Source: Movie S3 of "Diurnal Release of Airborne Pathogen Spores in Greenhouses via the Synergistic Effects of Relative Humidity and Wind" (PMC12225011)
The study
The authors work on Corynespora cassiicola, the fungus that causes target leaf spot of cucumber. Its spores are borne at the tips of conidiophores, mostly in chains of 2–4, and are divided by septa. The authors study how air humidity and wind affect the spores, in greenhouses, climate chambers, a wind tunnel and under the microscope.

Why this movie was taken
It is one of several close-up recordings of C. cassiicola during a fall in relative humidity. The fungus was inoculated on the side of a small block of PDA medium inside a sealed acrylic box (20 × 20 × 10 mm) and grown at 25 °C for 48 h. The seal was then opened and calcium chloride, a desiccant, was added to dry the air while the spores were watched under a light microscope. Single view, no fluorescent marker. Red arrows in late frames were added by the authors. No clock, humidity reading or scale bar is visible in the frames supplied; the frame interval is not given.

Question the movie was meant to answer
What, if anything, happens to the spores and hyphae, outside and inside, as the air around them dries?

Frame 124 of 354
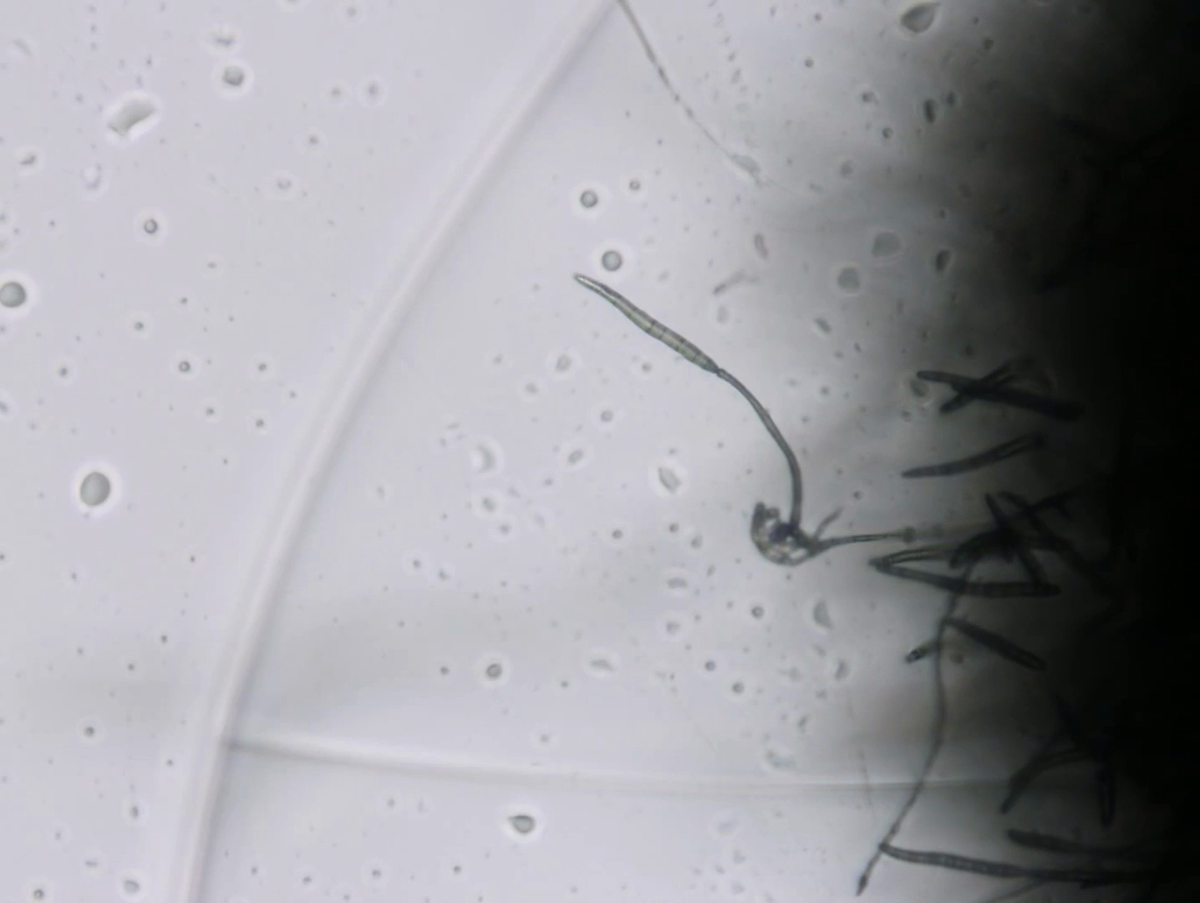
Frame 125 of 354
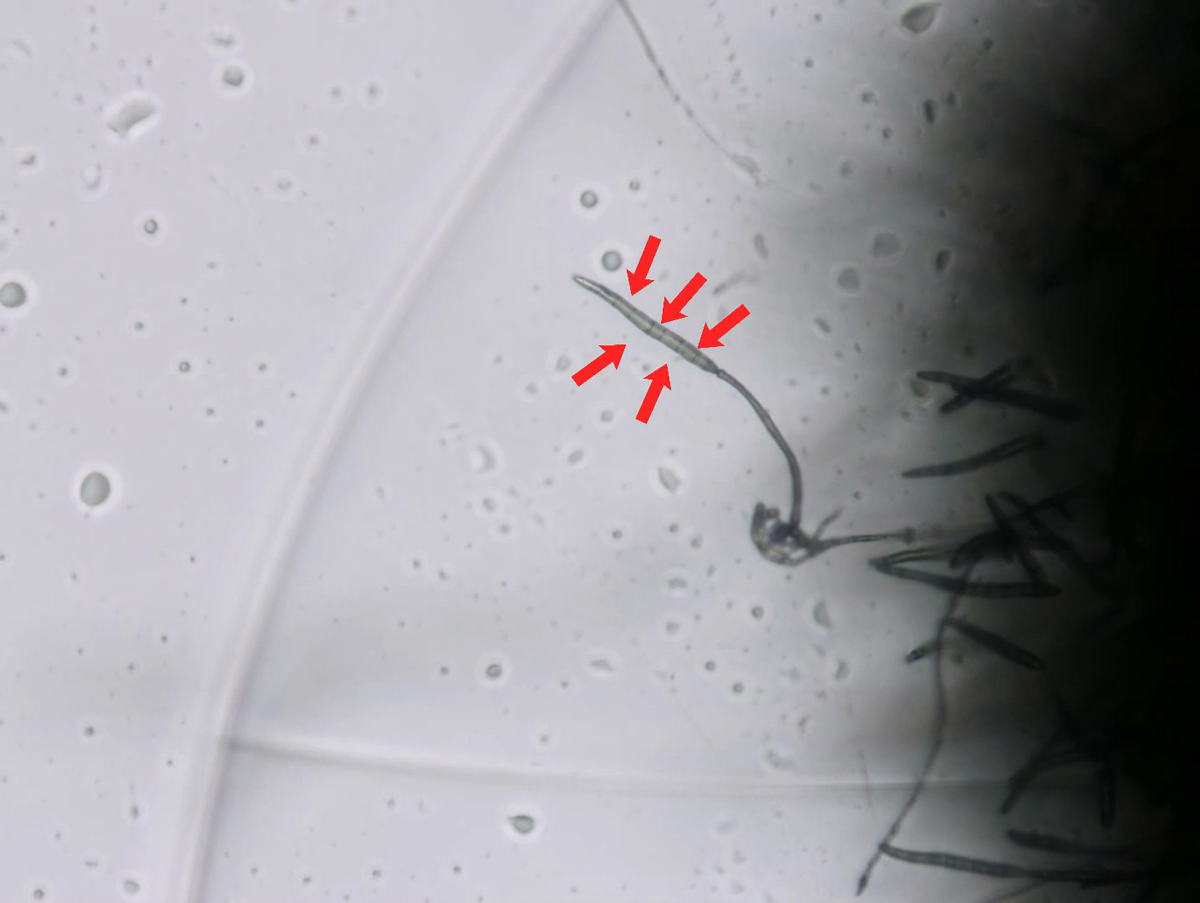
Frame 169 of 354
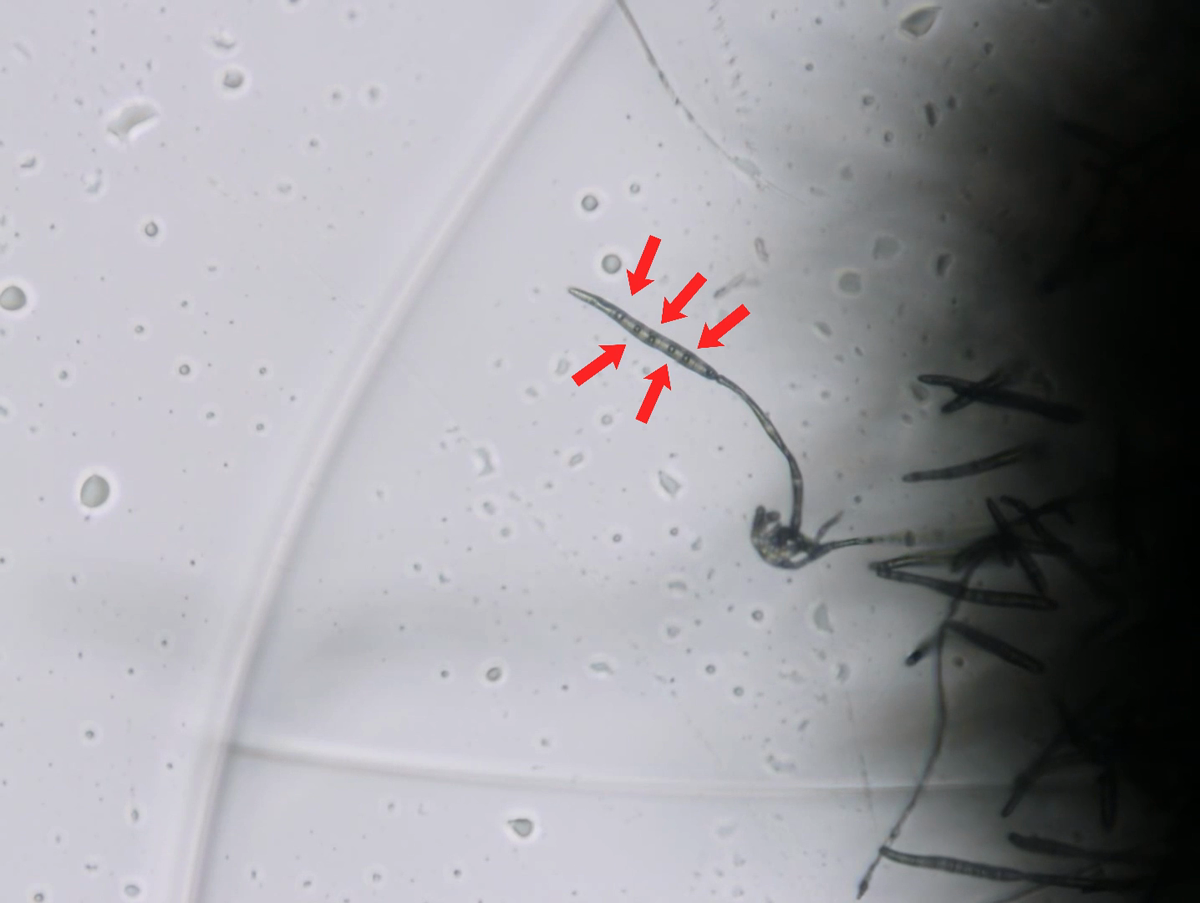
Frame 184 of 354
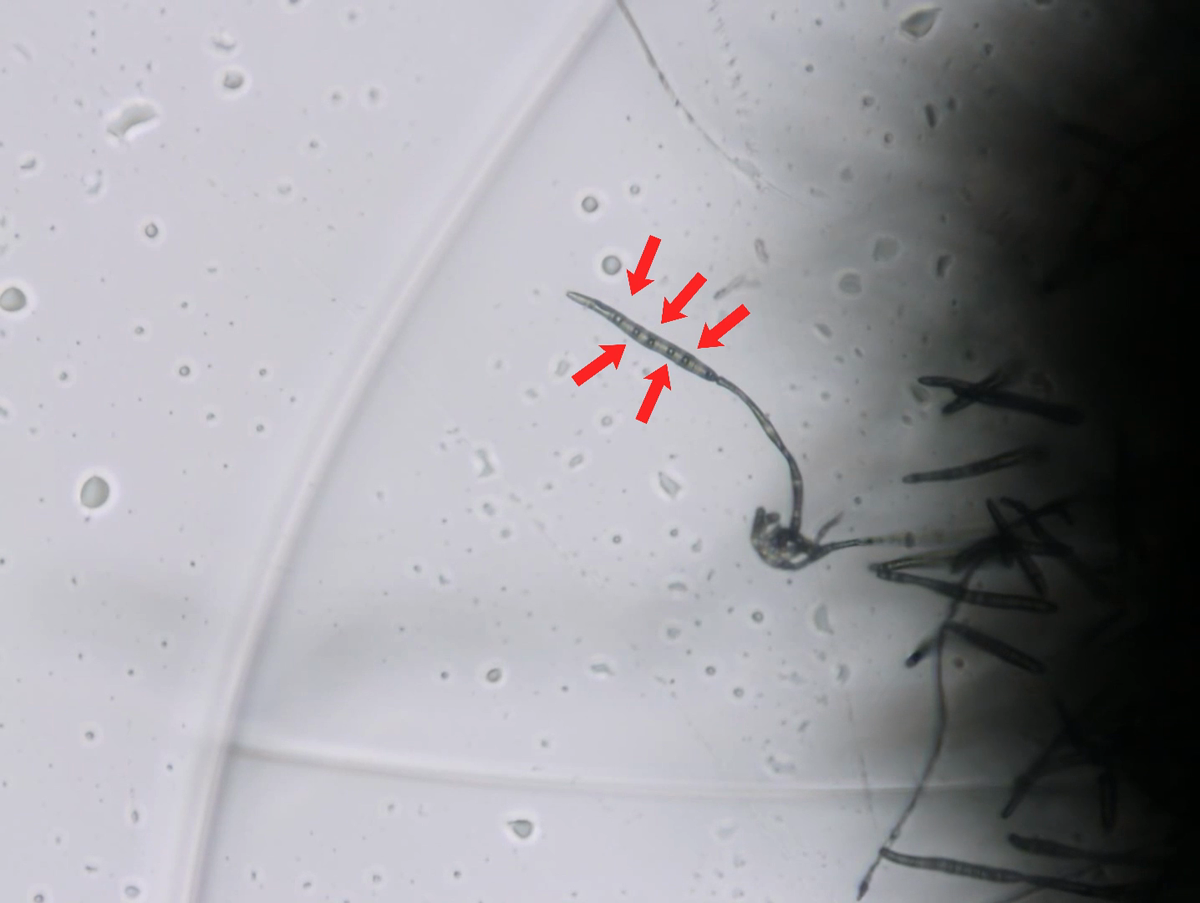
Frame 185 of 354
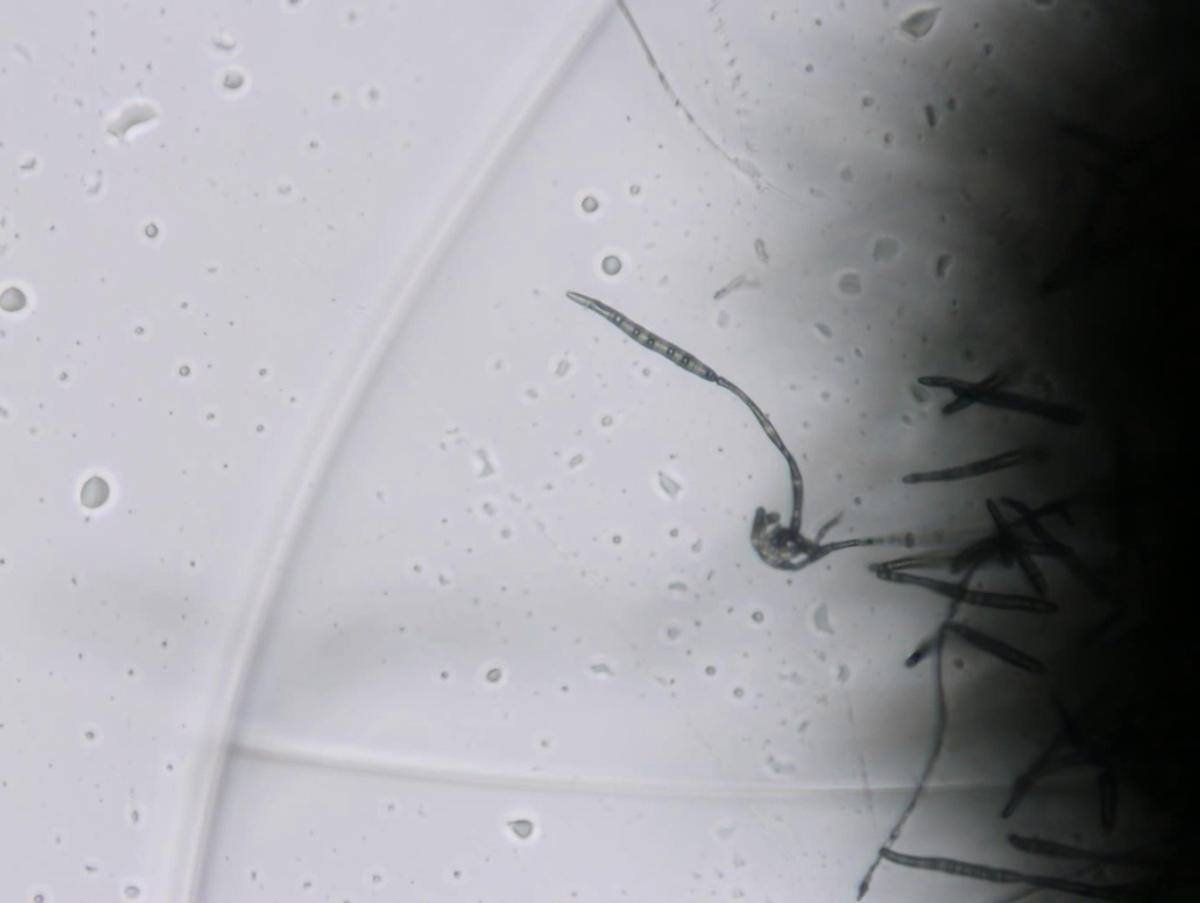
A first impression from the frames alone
The stalk curls tighter as it dries and swings the spore through a large angle, possibly like a Bourdon tube. Seen: from about frame 92 the stalk curves more and turns the spore always in essentially the same sense, by roughly 17 degrees in all, slowing after about frame 300; the basal knot hardly moves. Known: a curved tube with a flattened section bends more when its internal pressure drops. Inference: the stalk's existing curve and flattening may turn water loss into directed rotation, moving the spore in the boundary layer or loading its junction. Uneven wall shrinkage is the main alternative.

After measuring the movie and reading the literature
A drying stalk bends and turns its spore
As the air dries, one curved fungal stalk narrows and bends further at two places, turning the spore it carries steadily by about 15 degrees, but this pattern was measured in one stalk only and its cause is untested.

Limits first. The tests the mechanism needs (reversible humidity cycling, osmotic turgor loss, killed stalks, free straight against curved stalks) cannot be run on these movies. The movement is seen; its cause is untested. The detailed claim covers 1 stalk.

In S3 the exposed conidium of Corynespora cassiicola is nearly still from frame 60 to 92, then turns one way by 15.2°, fastest at frames 115-130 and slowing after 300. Drift is a translation, the basal knot follows the glass within about 3 px, and spore length is constant after frame 105. The junction angle changes by only -0.4°, so the stalk carries the spore round.

'Curls tighter' needs correcting. The stalk gains about 6.5° low down and 12° just below the conidium, while the stretch between straightens slightly. Close-ups suggest collapse into a twisted ribbon. Curvature rises where projected width falls (r=-0.61, shift p=0.02, few independent stretches). Existing curvature does not predict it beyond chance (r=0.64, p=0.17), and two curved stretches, near s=10 and s=80 px, gained none.

Timing is mixed. At the lower bend, narrowing and bending are level at frame 130, though bending is ahead at 120. At the upper bend, 74% of narrowing but 36% of bending is complete at 130. Gas-like spots appear at frames 132-161, yet the spore turns about 10° more without visible recoil. This weighs against a strict Bourdon tube but does not exclude tension in other cells. Late wall shrinkage fits and is untested.

Repeats are weak. A large turn occurs in 1 of 2 other close-ups; the two-bend pattern in 0 of 2. The S2 chain turns 19-25°, but its traced base segment already turns 18°, so it mostly swings from at or below that base. In S1 a stalk flattens and twists while its conidium stays at 59.5-60.5° from frame 241; a second conidium turns 7°. S1 spores began in contact with droplets and may be held by the glass, so this is not a clean refutation.

The source paper says hyphae and spores wrinkle, twist and jerk on drying, and calls S3 slight deformation with small oscillations. Figure 2 plots no stalk bending. Supplementary figure images, including S4 and S6, remain unopened. The nearest other opened paper describes a dehydration hinge in plant petioles.

Verdict: the turn is confirmed in one stalk, with corrected size and place. Ribbon collapse is the leading explanation at about 45%, and the mechanism cannot be told from these data.

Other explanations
1. Uneven wall shrinkage (hygroscopic) as main drive, ~30%. For: the turn continues after most upper-stalk narrowing; an already wrinkled, nearly straight S2 chain still swings about 19-25°. Against: does not by itself explain why bends lie where width fell. Untested with killed stalks.
2. Strict pressure-driven Bourdon tube, ~12%. For: overall sense follows the existing curve, and the narrow face lies in the bending plane. Against: two curved stretches did not tighten; upper bending lags narrowing; gas-like spots appear at frames ~132-161, yet the conidium turns ~10° further with no visible recoil. Caveat: individual cells may keep tension, and the spots' contents in the stalk are not identified.
3. Softening or local buckling under small surface or contact forces, ~8%; not tested.
4. Outside pull (water film, agar shrinkage, moving knot), ~4%: the knot follows the glass within ~3 px, though some droplets remain.
5. Drift, focus or tilt, ~1%.

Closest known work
Nearest: PMC12225011 (source, opened). Same: drying wrinkles and twists hyphae and spores, with movement. Left as new: a measured one-way turn carried by the stalk, and two bends where projected width falls, in one stalk.
PMC12722063 (opened in passages): dehydrating U-shaped petioles bend at a local hinge. Same: water loss and a geometric hinge. Differs: multicellular, gravity-loaded plant organ whose section opens.
Abstract only, not opened: PMC4596474 (fern flap and sporangium movement); PMC12536064 (questions cavitation in drying lichen hyphae).
Older papers on drying-driven conidiophore movement (Meredith, Jarvis) are recalled from memory, not found in the search, so print novelty is not established.

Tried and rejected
Rejected: uniform curling; drift, focus or tilt; bending at the conidium junction (-0.4°). Recoil with gas spots was not seen in the conidium; the basal segment relaxes ~1-2° around frames 121-150, near noise, and could be a small local recoil.
Unreliable and not used: S1 automatic traces on the right stalk, the S1 right-stalk line fit at frames 441-601 (jump to 38-39°), S2 tip-end values at 340 and 400. S2 base and tip points were placed by eye.
S1 also includes a stalk segment at 74-77.5° that rises and returns to 75.5°, so not one-way.
An out-of-focus conidium in S3 (x≈940, y≈665) swings abruptly at frames ~117-122; its stalk is not visible enough to test.
Correction to my first draft: I used S2 as agreement. Its traced base segment itself turns 18° (125 to 107°) while the chain turns 19-25°, so the curvature within the trace hardly rises.

